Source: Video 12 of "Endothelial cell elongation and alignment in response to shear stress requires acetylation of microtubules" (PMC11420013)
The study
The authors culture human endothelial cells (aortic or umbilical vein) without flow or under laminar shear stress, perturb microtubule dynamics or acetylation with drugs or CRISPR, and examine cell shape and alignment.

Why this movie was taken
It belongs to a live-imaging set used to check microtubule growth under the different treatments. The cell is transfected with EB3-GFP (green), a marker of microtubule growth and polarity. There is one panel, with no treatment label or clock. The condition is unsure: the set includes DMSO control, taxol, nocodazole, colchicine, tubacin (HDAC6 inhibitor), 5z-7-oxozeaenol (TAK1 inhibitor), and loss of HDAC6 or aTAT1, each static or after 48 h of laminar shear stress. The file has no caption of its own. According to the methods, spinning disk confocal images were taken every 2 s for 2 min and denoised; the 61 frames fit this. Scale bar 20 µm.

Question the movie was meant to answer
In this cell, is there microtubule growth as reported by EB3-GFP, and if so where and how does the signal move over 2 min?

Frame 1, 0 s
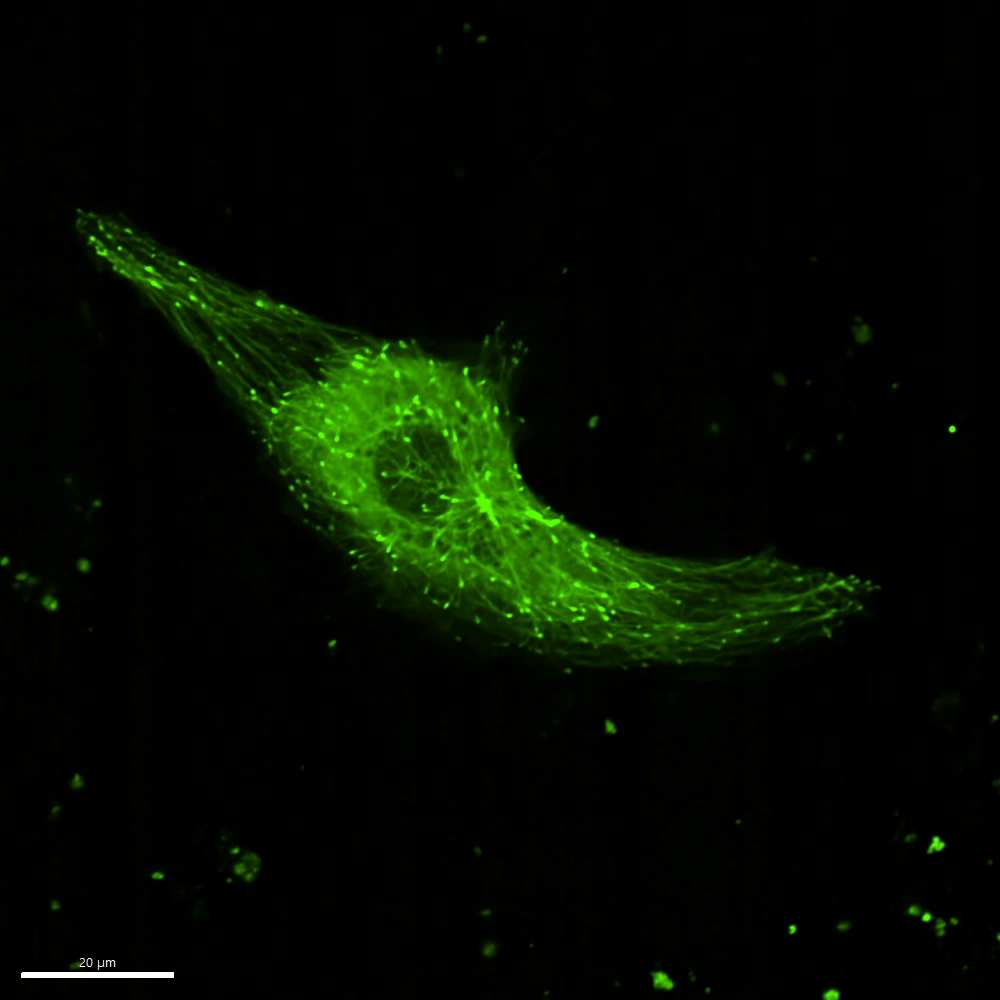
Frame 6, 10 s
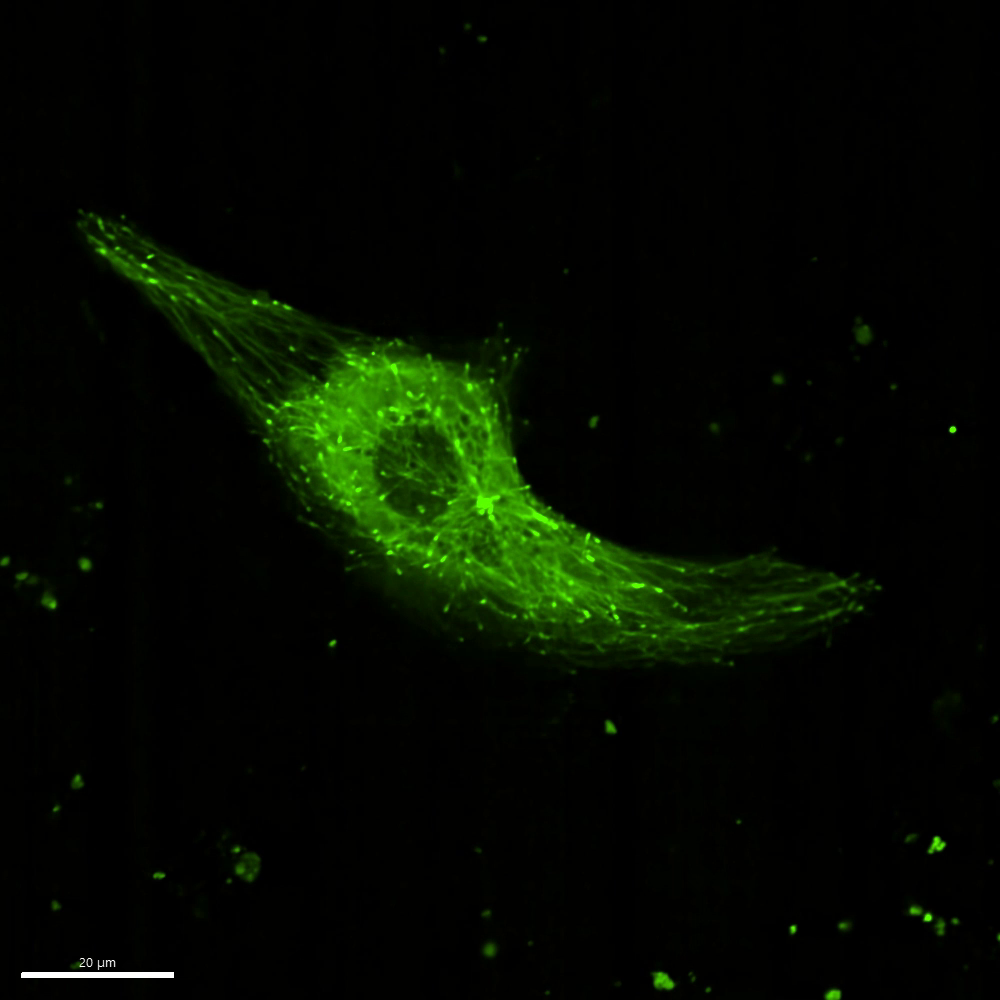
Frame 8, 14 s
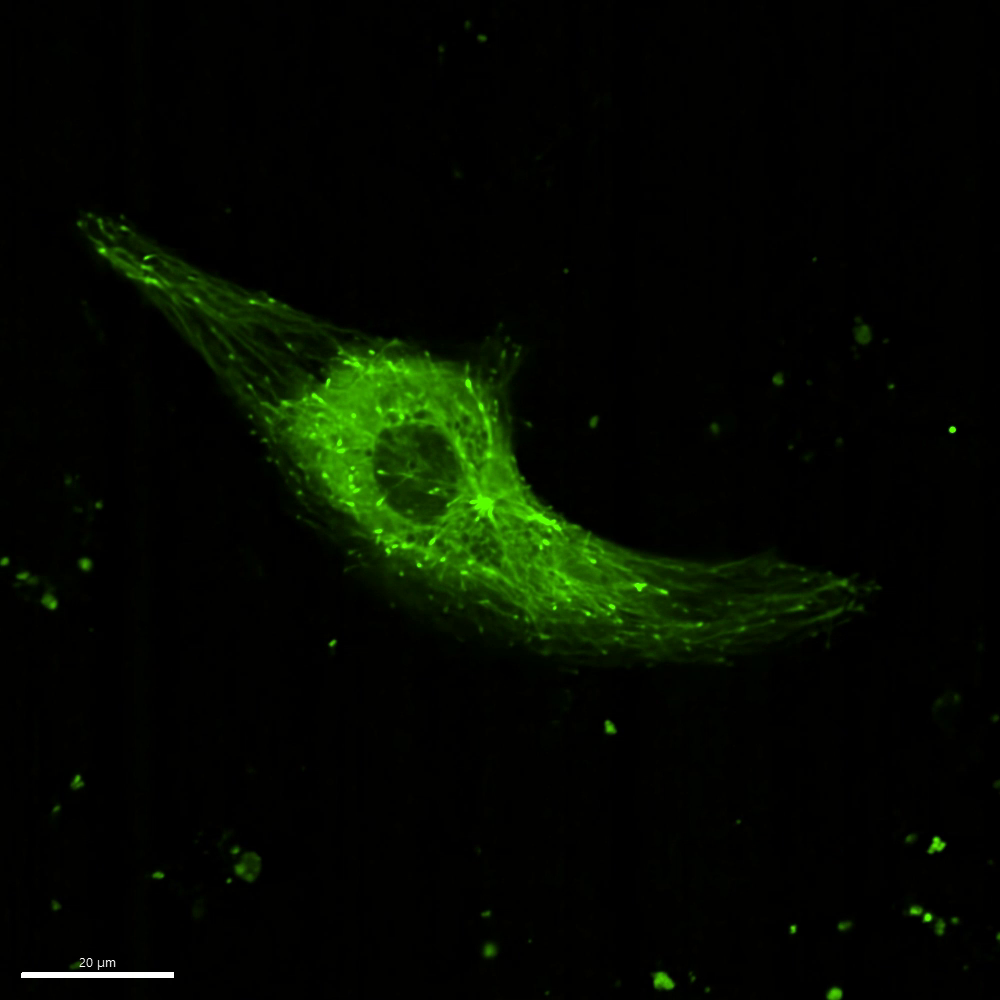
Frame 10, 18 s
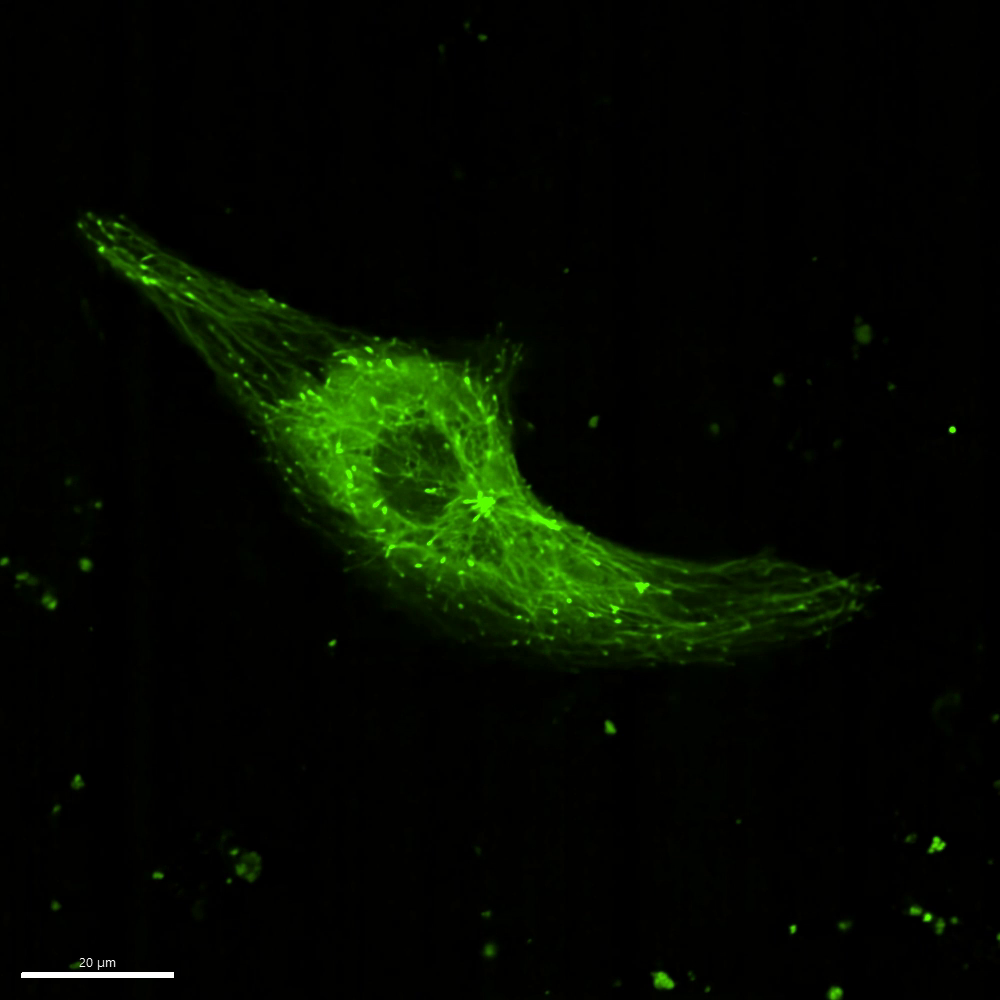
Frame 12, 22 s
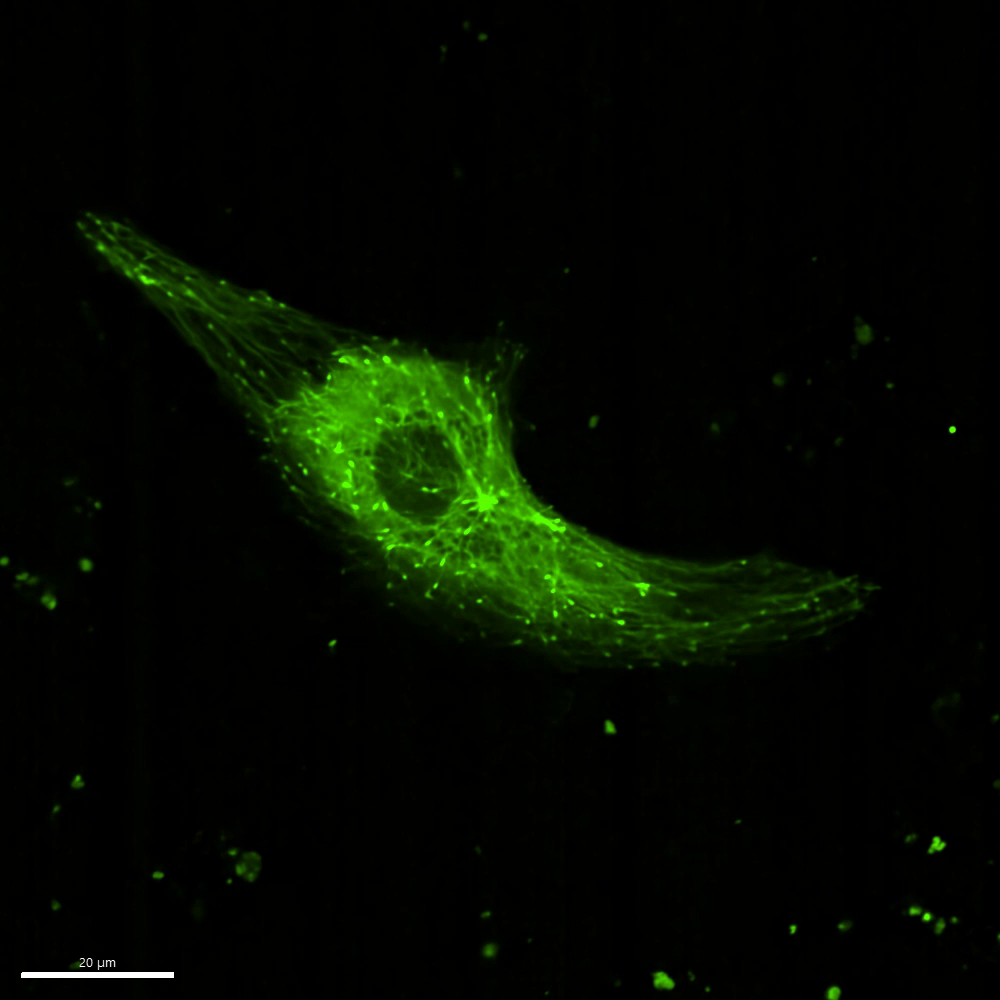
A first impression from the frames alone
Caps look too long for how slowly the tips move. Seen: caps are about 1 µm long, and some rods reach about 2 µm, yet the tracked median advance is about 0.08 µm/s. Established: the length of an EB comet is roughly growth speed times the time the cap needs to mature, and that time is usually a few seconds. Inference: a 1-2 µm cap at this speed implies ten seconds or more of EB3 retention, even allowing for optical blur. Either the tubulin cap matures unusually slowly here, EB3-GFP is overexpressed and saturates the tip, several tips overlap, or the real frame interval is shorter than 2 s. A shorter interval would turn both the slow speed and the long lifetime into ordinary values, so this point bears on every rate in the notes.

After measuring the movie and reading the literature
Slow microtubule tips carry ordinary-length EB3 caps
In this one HDAC6-knockout cell the microtubule tips do grow slowly, but their average EB3 cap is not too long for that speed: much of its visible length is blur, and the rest fits a cap lifetime of a few seconds.

EB3 marks the freshly added stretch behind a growing microtubule tip, so its length should be about growth speed times the time the site survives. The first reader saw 1-2 µm caps at about 0.08 µm/s, inferred ten seconds or more of retention, and suspected slow cap maturation, overexpression, overlap or a wrong clock. Raw metadata, a bead standard, matched expression and cap-by-cap fits were not available, so the verdict concerns the average directed cap in one cell.

The slow movement is real. Directed tips (435 of 1,078 tracks) advance at a median 0.091 µm/s, whatever the linking radius, and shuffling frames removes most such tracks. The Video2 composite identifies the cell as static HDAC6 knockout.

The apparent length is also there, median full width 0.96 µm, but much of it is not cap: the same caps are 0.56 µm wide across, where a single microtubule is far thinner than the blur. A blur-convolved fit leaves a tail of 0.41 µm, or 4.5 s of decay. The fit returns 0.02 µm on the lateral null, and including clipped caps barely changes it. At 0.10-0.15 µm/s the tail is 0.44 µm, inside the range of 3 of 3 control movies, 0.31-0.49 µm. Ten-second retention is not seen in the average or in any speed bin. Rods above 1.5 µm are 12% of caps, fewer than in controls; some may be overlapping tips (inference).

The clock explanation is unlikely. With the stated 2 s, 3 of 3 controls give 0.25-0.36 µm/s, near published values. An error in this movie alone would leave its caps shorter than in all 5 movies with comparable speeds.

Several measurements lean the other way. Mean L/v is 4.5 s against 1.9-3.3 s in controls, and 6.4 s in the slowest third, where controls have no match. The lattice baseline is 13% of peak against 3-7%. Undirected tracks were not fitted. A modestly longer cap lifetime, or some overexpression, therefore remains possible. The published decoration time in cultured cells is about 2 s, with length following speed, as it does within this movie.

What remains is slow growth. Both HDAC6-knockout cells are slow (0.097 static, 0.134 µm/s flow) and both tubacin cells are not (0.283, 0.361), though aTAT1-knockout under flow is also lowish at 0.179. The supplement calls EB3 movement similar across acetylation treatments. With one cell per condition and no rescue, the cause is untested. The finding as written is ordinary: slow tips, normal caps, and blur.

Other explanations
1. FRAME INTERVAL REALLY ABOUT 0.5 s (about 3%). For: no metadata; multipoint acquisition. Against: Methods state 2 s for 2 min, and 61 frames fit. At 2 s, 3 of 3 controls give 0.25-0.36 µm/s, beside 11.3 µm/min (0.19 µm/s) in HUVECs and 0.33 µm/s in HT1080; at 0.5 s they would be 1.0-1.4 µm/s. If only this movie were faster, its tips at 0.36 µm/s should have tails of 0.72-1.53 µm as in 5 of 5 movies with enough such tips, not 0.41.
2. MODESTLY SLOWER CAP MATURATION (about 12%). For: L/v 4.5 s against 1.9-3.3 s; 6.4 s in the slowest third. Against: speed-matched L within the control range; tubacin and aTAT1KO tails are longer still at the same speed.
3. EB3-GFP OVEREXPRESSION as the cause of long caps (about 5%). For: visible lattice; baseline 13% of peak against 3-7% in controls. Against: the tail is not long. Expression is not comparable because display scaling is unknown; a contribution to the slow growth is untested.
4. OVERLAPPING TIPS. Plausible for some rods near 2 µm, where images clip and merge at the centrosome; not measured one by one. Explains outliers, not the median.
5. TRACKER BIAS TO LOW SPEED. Rejected: radius-independent here, and the same tracker finds fast tips elsewhere.

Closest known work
PMC8606533 (opened), the nearest: EB3 in HT1080; decoration time about 2 s; mean comet 1.25 µm at 0.33 µm/s; length correlates with speed; nocodazole lowers both. Same: length follows speed, blur must be fitted, few-second decay. Differs: cancer cells, 0.5 s frames, no HDAC6. What is left as new for cap length: nothing.
PMC3672205 (opened): HUVEC growth 11.3 µm/min; VEGF slows growth to 8.4 µm/min while lengthening EB1 comets (2.17 to 3.03 µm) with lattice staining. A real case of caps too long for their speed; here the blur-fitted tails are short.
PMC7018511 (search result only, a check, not opened): slower GTP hydrolysis extends GTP caps.
Searches for HDAC6 loss and EB growth speed found no direct match in the open part of PMC. From memory only, a lead: Zilberman et al. 2009 (J Cell Sci) on HDAC6 inhibition slowing growth and raising EB1 at tips; so the slow growth may be known too.

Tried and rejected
Linking bias (three radii, shuffled frames). Clipping (with, without and only clipped caps), gamma 2.2, lateral null. Composite tracking checked against full resolution: HDAC6KO 0.097 and 0.091, tubacin 0.283 and 0.288, aTAT1KO 0.253 and 0.266, static control 0.368 and 0.349, flow control 0.238 and 0.246 µm/s. Frame-to-frame decorrelation, tracker-free, also puts both HDAC6KO panels slowest of the ten in Video2, but it depends on cap length too. Gamma and other display scaling are unknown, so absolute L is uncertain; comparisons assume similar scaling between movies.

